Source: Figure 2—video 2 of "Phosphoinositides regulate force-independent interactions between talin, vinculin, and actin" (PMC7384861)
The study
The authors purify full-length human talin2 and vinculin, two focal adhesion proteins that hold themselves in inhibited shapes, and test in vitro, without cells or applied force, how they interact with each other, with actin and with lipid membranes.

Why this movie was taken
It is part of the tests, without membranes, of how the two proteins together affect actin filaments. Actin (0.6 µM, rabbit skeletal muscle) polymerises with 1 µM talin2 and 1 µM Vn2A, a full-length vinculin with two mutations (N773A, E775A) that weaken its head-tail inhibition. Single-colour TIRF microscopy, which images close to the coverslip: the grey signal is ATTO488-actin (10% of the actin per the caption; the methods say 5%). Talin2 and vinculin are unlabelled and not visible. A little biotin-actin (0.5%) tethers filaments to the coated glass; methyl-cellulose is in the buffer. One panel; one image every 15 s; printed clock 0 to 735 s. Scale bar 5 µm.

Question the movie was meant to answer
How do the amount and arrangement of actin filaments change over time while actin polymerises with both proteins present?

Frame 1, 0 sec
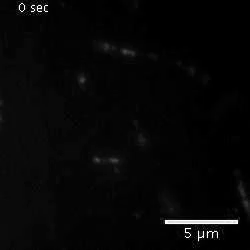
This is a purified system in which actin monomers assemble into filaments alongside two focal adhesion proteins, with no cells, membrane or force. Actin nucleates slowly because the first small oligomers fall apart easily. Once a nucleus survives, it elongates mainly at its barbed end, and from other work 0.6 µM actin should support roughly 1 µm of growth per minute. Talin carries several actin-binding sites and vinculin-binding helices that are mostly buried in its folded shape. Vinculin's head binds talin and its tail binds actin, but the head normally holds the tail. The Vn2A mutations loosen that grip, so the test is whether loosened vinculin and talin can open each other enough to bind filaments, and perhaps crosslink them.

At clock 0 actin is at an early stage of assembly: only a few dim filaments lie near the glass, most of the surface is empty, and none are visibly bundled. Segments of about 2–3 µm mean that polymerisation began before the clock started. Their beaded look fits sparse ATTO488 labelling, with parts probably rising out of the thin TIRF layer. A broken row of spots spanning about 8 µm could be one intermittently visible filament or several end to end. Nothing yet reports talin or vinculin activity.

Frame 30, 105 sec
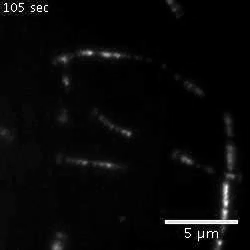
Actin is in its elongation phase, and filaments are also settling onto the glass. The isolated low filament lengthens from about 2 to 4.7 µm, adding new segments beyond its older speckles at both ends, roughly 0.7–0.9 µm per minute each. That is near the barbed-end rate expected here, so talin and vinculin do not obviously block growth. In other work pointed ends grow slowly and sporadically (PMC4375888), so two fast ends could mean two overlapping filaments of opposite polarity, or an end still settling into view. The long dotted row behaves as one filament, because its outer end swings into a smooth curve while the rest stays in line, as expected of a flexible polymer held along part of its length. Other filaments, at first blurred and mobile, sharpen and hold position, probably caught by biotin tethers.

The first probable bundle also appears. Between 60 and 75 s part of one filament straightens and becomes about three times as bright per length as the low filament, and it stays so through 105 s. A single filament settling flat should not outshine others that much, so several probably lie side by side, having landed together or zippered between images. Activated vinculin can zip filaments within seconds in other assays (PMC7682986), but methyl-cellulose crowding can also bundle actin (PMC2443286). By 105 s a dimmer, mobile stretch extends about 4.6 µm beyond it, far too fast for growth.

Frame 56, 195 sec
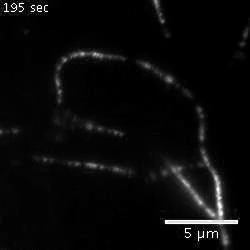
Actin keeps elongating, and the growing filaments are now long enough to meet. The low filament reaches about 7 µm, each end still adding roughly 0.8 µm per minute, so monomer is not yet limiting. Between 120 and 135 s the long filament's free end swings onto a short filament beside it, and the two then form one smooth hook that keeps its tight bend through 195 s. Keeping a stiff polymer bent needs an attachment, perhaps a biotin tether or side binding to the short filament. The bundle's loose extension swings one way, then the other. By 180 s it lies in line with the growing end of the long curved filament, making a nearly continuous arc. They could be crosslinked, annealed or merely touching, but the arc still holds 15 s later despite a new kink.

At 195 s a straight arm about 5 µm long diverges from the bundle, surrounded by a diffuse haze. Growth could add only about 0.2 µm per end in one 15 s interval. The bundle does not dim when the arm appears, so the arm is probably not a filament that peeled off it. The haze suggests actin still partly above the TIRF layer, settling from solution with one end caught on the bundle. Talin–vinculin links or methyl-cellulose crowding could hold that contact.

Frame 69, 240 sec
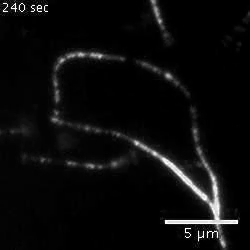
Several actin filaments now lie side by side in the arm, the clearest bundle so far. Between 195 and 210 s its sharp part lengthens from about 5 to 8 µm and its signal more than doubles, to about four times that of the low filament per length. Growth cannot do this, so a bundle is probably settling flat from solution, base first, although more filaments may have zippered on. A faint dotted filament crossing the arm's tip at 195 s mostly disappears by 210 s and could be one of them.

The arm then binds along its neighbour: between 225 and 240 s the fork closes by about 0.8 µm and the shared stem beyond it brightens, as expected of side-by-side zippering. By 225 s the middle filament has swung against the hook's end. By 240 s the arm bends into line with the middle filament's other end, crossing a gap of about 1.5 µm in 15 s and closing a loop. Swinging filaments met there, and whether they joined or only cross is unclear. Mutually opened talin and vinculin could be crosslinking here, but methyl-cellulose crowding could too.

The low filament's outer tip still advances about 0.8–1 µm per minute, so assembly continues.

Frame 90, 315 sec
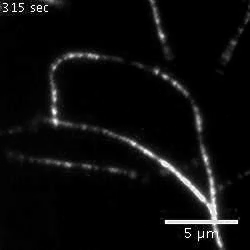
Actin keeps elongating, and the bundled arm proves stable while most new contacts stay loose. The arm holds its bright stretch and fork for the full 75 s, as expected if several filaments are held side by side. It now bends with the middle filament as one smooth arc, so those two are probably joined or overlapping. The fork does not zipper further, although the shared stem beyond it brightens by about a third.

The loop's sharp corner looks like a crossing rather than an end-to-end joint: the middle filament grows a dim tip about 0.8 µm past it, and by 285 s a thin segment continues from the curved filament for about 2 µm. That segment vanishes by 315 s, probably by leaving the TIRF layer. The low filament swings up to touch the middle one at 300 s but lies straight and free 15 s later, so contact in methyl-cellulose alone does not guarantee bundling. Whether talin–vinculin crosslinks stabilise the arm cannot be seen.

The low and upper filaments' tips each advance roughly 1 µm in 75 s, about 0.8 µm per minute. That matches the earlier rate per end, so monomer is still plentiful.

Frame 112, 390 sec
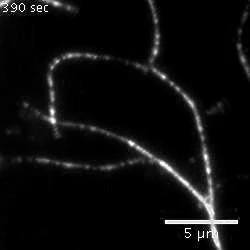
Actin is shifting from isolated growth to a sparse, connected network, because longer filaments reach their neighbours more often. By 375 s the upper filament's tip has met the arc; at 390 s its end bends and a short tail just shows on the far side, so it is probably crossing. The low filament's inner end reaches the bright arm over the same period, then bends upward to meet it by 390 s. Contacts lasting about 15 s suggest some adhesion, possibly through talin–vinculin links, but crowding or chance overlap remains possible.

The bundle meanwhile starts to loosen near its fork. Signal there falls by about a fifth, while the half toward the loop stays equally bright, so bleaching is not the cause. The fork opens into a small triangle and the arc beside it brightens by about a quarter, as if part of the arm's actin has peeled away and lies on the arc instead, although settling could also brighten the arc. Such partial release is what reversible crosslinks would allow.

The curved filament's tip emerges past the crossing and gains about 0.6 µm, while bright speckles behind it stay in place. That is true subunit addition at roughly 0.5 µm per minute; this single tip cannot show whether monomer is falling.

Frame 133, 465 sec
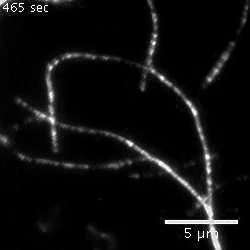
Actin keeps growing through existing contacts, so the network gains crossings more than new bundles. The upper filament's tip emerges clearly past the arc by 405 s and lengthens to about 1.6 µm beyond it by 465 s, roughly 1 µm per minute, which confirms a crossing. The arc runs smoothly through it, so its two segments could be annealed or overlapping. The curved and middle filaments' tips gain about 1.0 and 0.6 µm, so monomer is not exhausted.

The bundled arm keeps thinning near its fork, where the signal falls by roughly another quarter, while the half toward the loop holds. Filaments are probably peeling, sliding or shortening in that part of the bundle, as reversible crosslinking would permit; the small triangle beside it persists.

The low filament's inner end stays against the bright arm throughout, even as its outer part bends upward. This favours adhesion over chance, possibly talin–vinculin crosslinking, but crowding or tethering could also hold it. The right-hand filament still swings freely, while blurred filaments newly visible below the network probably drift in from solution.

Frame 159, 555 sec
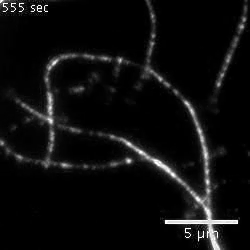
Actin is still elongating, but the network gains new contacts rather than new bundles. The curved filament's tip grows about 1 µm to reach the low filament by 525 s, no slower than in the preceding intervals, so falling monomer is not evident. It stays there through 555 s without zippering along the low filament, so whether it is linked, crossing or only touching is open.

The low filament's inner end does the opposite. By 525 s it ends in a bright speckle about 1 µm short of the bundled arm and remains there, so its long contact with the arm was reversible or only an overlap. The end may have bent out of the TIRF layer or broken.

The arm itself has lost about half of its signal near the fork since 315 s, leaving the bright stretch confined to the part nearer the loop. Because that part has not dimmed, this is a local loss of filaments, not bleaching. Crosslinks, whether from talin–vinculin or crowding, therefore hold a core of the bundle but let other filaments go.

Blurred filaments appear inside the loop from 525 s, and one forms a short stub on the arc at 540–555 s, probably arriving from solution. The upper filament's tip blurs, so its growth cannot be read.

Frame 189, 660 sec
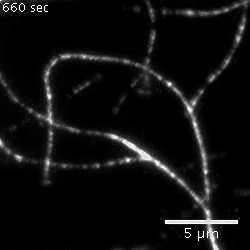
Actin is now reinforcing its bundle while continuing to elongate. Between 585 and 615 s a thick stretch appears on the arm, toward the loop from its original bright part, with roughly half again as much signal; by 660 s the brightening extends about another 1.5 µm toward the loop. Both steps are too fast for growth. The first begins where the low filament rejoins the arm at 600 s, so that filament's end may now lie alongside. Blurred filaments hover over the arm at 585 and 645 s, just before each step, so landing from solution is also likely. Links between talin and loosened vinculin could hold the added actin, but crowding could too.

The low filament's bright speckle remains in place as it rejoins, so the dim stretch beyond it grew or returned to the TIRF layer, and a break is less likely. The curved filament grows about 1.2 µm beyond the low filament (roughly 0.65 µm per minute), revealing a crossing without zippering.

The right-hand filament swings against the arc, away at 600 s, then back, forming a sharp Y from 645 s. Meanwhile, a filament several micrometres long appears abruptly near the upper filament and a short one sharpens inside the loop, adding actin by landing as well as by growth.

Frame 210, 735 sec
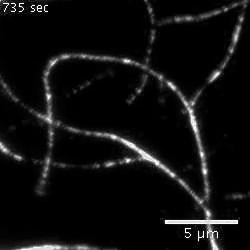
Actin ends the movie as a sparse network that is still growing, while a probable bundle assembled elsewhere settles nearby. From 675 s a blurred streak comes into focus below the network, swings as a dotted filament, and by 720–735 s brings a stretch as bright as the arm's thickest part to the edge of the field. It appears far too fast for growth, so it probably settled from solution as several filaments already held side by side; the edge cuts it off, so its thickness and any link to the network cannot be judged. Opened talin and vinculin could be its crosslinkers, but methyl-cellulose crowding remains an alternative.

The arm's thick stretch, the low filament's contact with it and the right-hand filament's Y all persist for 75 s. The Y's vertex barely moves, and the arc below it brightens only slightly and briefly, so this contact is stable without clear zippering. Another long filament swings down to meet the upper one by 735 s, too late to test whether they bind.

The curved filament's wagging tip gains about 0.7 µm, roughly 0.6 µm per minute, much as it has since it emerged from the crossing. Monomer therefore remains available and assembly has not reached its plateau.

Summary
Actin nuclei elongate by adding monomers, and the flexible filaments then meet, cross or associate sideways. Talin and loosened vinculin could link them if each opens the other, but both are unlabelled. At 0 s only a few dim filaments of about 2–3 µm lay near the glass. By 75 s one stretch was about three times as bright per length as a lone filament, the first probable bundle. At 195–210 s an arm appeared beside it, lengthening to about 8 µm and brightening to about four times a lone filament, too fast for growth and probably by settling from solution. By 240 s its fork had zippered slightly and filaments had closed into a loop. Between 315 and 555 s the arm lost about half its signal near the fork, while the part nearer the loop held; by 615 s it gained a new thick stretch there. Individual tips grew at about 0.6–0.8 µm per minute through crossings to the end. At 675–735 s another bright structure, probably already bundled, settled at the field's edge. Actin ended as a sparse network with local bundles.

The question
The movie answers partly. Actin near the glass increases steadily, from scattered short segments (0 s) to long connected filaments (735 s), through elongation and landing from solution, and no plateau is reached. Most filaments stay single and merely cross (390, 555 s). Bundling is local: the stem by 75 s, the arm by 210 s and again by 615 s, and a structure arriving by 735 s. The study's companion movie with the same actin and talin compares wild-type vinculin with Vn2A. At 735 s the Vn2A field has about half the total filament length and a third as many separate objects, but about 22% of that length is very bright, against 8% with wild-type vinculin. That supports more bundling, and fewer separate filaments, when vinculin's inhibition is loosened. The wild-type field also holds a few bright bundles, and these are single fields. Without actin-only, talin-only or vinculin-only movies I cannot assign bundling to the pair, because methyl-cellulose above 0.2% can bundle concentrated actin alone (PMC2443286).

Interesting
1. The bundle remodels instead of only growing. Its fork side halves in signal from 315 to 555 s while the adjacent stretch stays constant, so bleaching cannot explain it. The neighbouring arc brightens as the loss begins, so actin may transfer between bundles while crosslinks turn over. Moderate confidence; two-colour actin with labelled vinculin would test it.

2. Contact alone does not decide bundling. Several crossings here never zipper, and the acute Y formed by 645 s holds without clearly closing. In the study's other close-up of the same mixture a V of two filaments closes into one bright bundle between 105 and 195 s. With talin-peptide-activated vinculin, zippering runs at about 38 µm per minute and at angles beyond 60 degrees (PMC7682986), so tethering may matter more than angle. Low to moderate confidence; score encounters by angle and mobility, with and without each protein.

3. Tip growth hardly changes. Each end of the low filament adds about 0.75 µm per minute to 210 s, and the curved filament's tip averages about 0.65 from 315 to 735 s, so neither strong monomer depletion nor persistent capping is evident. Constitutively active talin–vinculin complexes pause barbed ends without changing growth between pauses (PMC11532549), and 15 s sampling could miss brief pauses. Two fast ends on the low filament hint at overlapping filaments of opposite polarity, like the mixed-polarity bundles made by activated vinculin (PMC7682986). Low confidence; measure marked seeds at constant monomer.

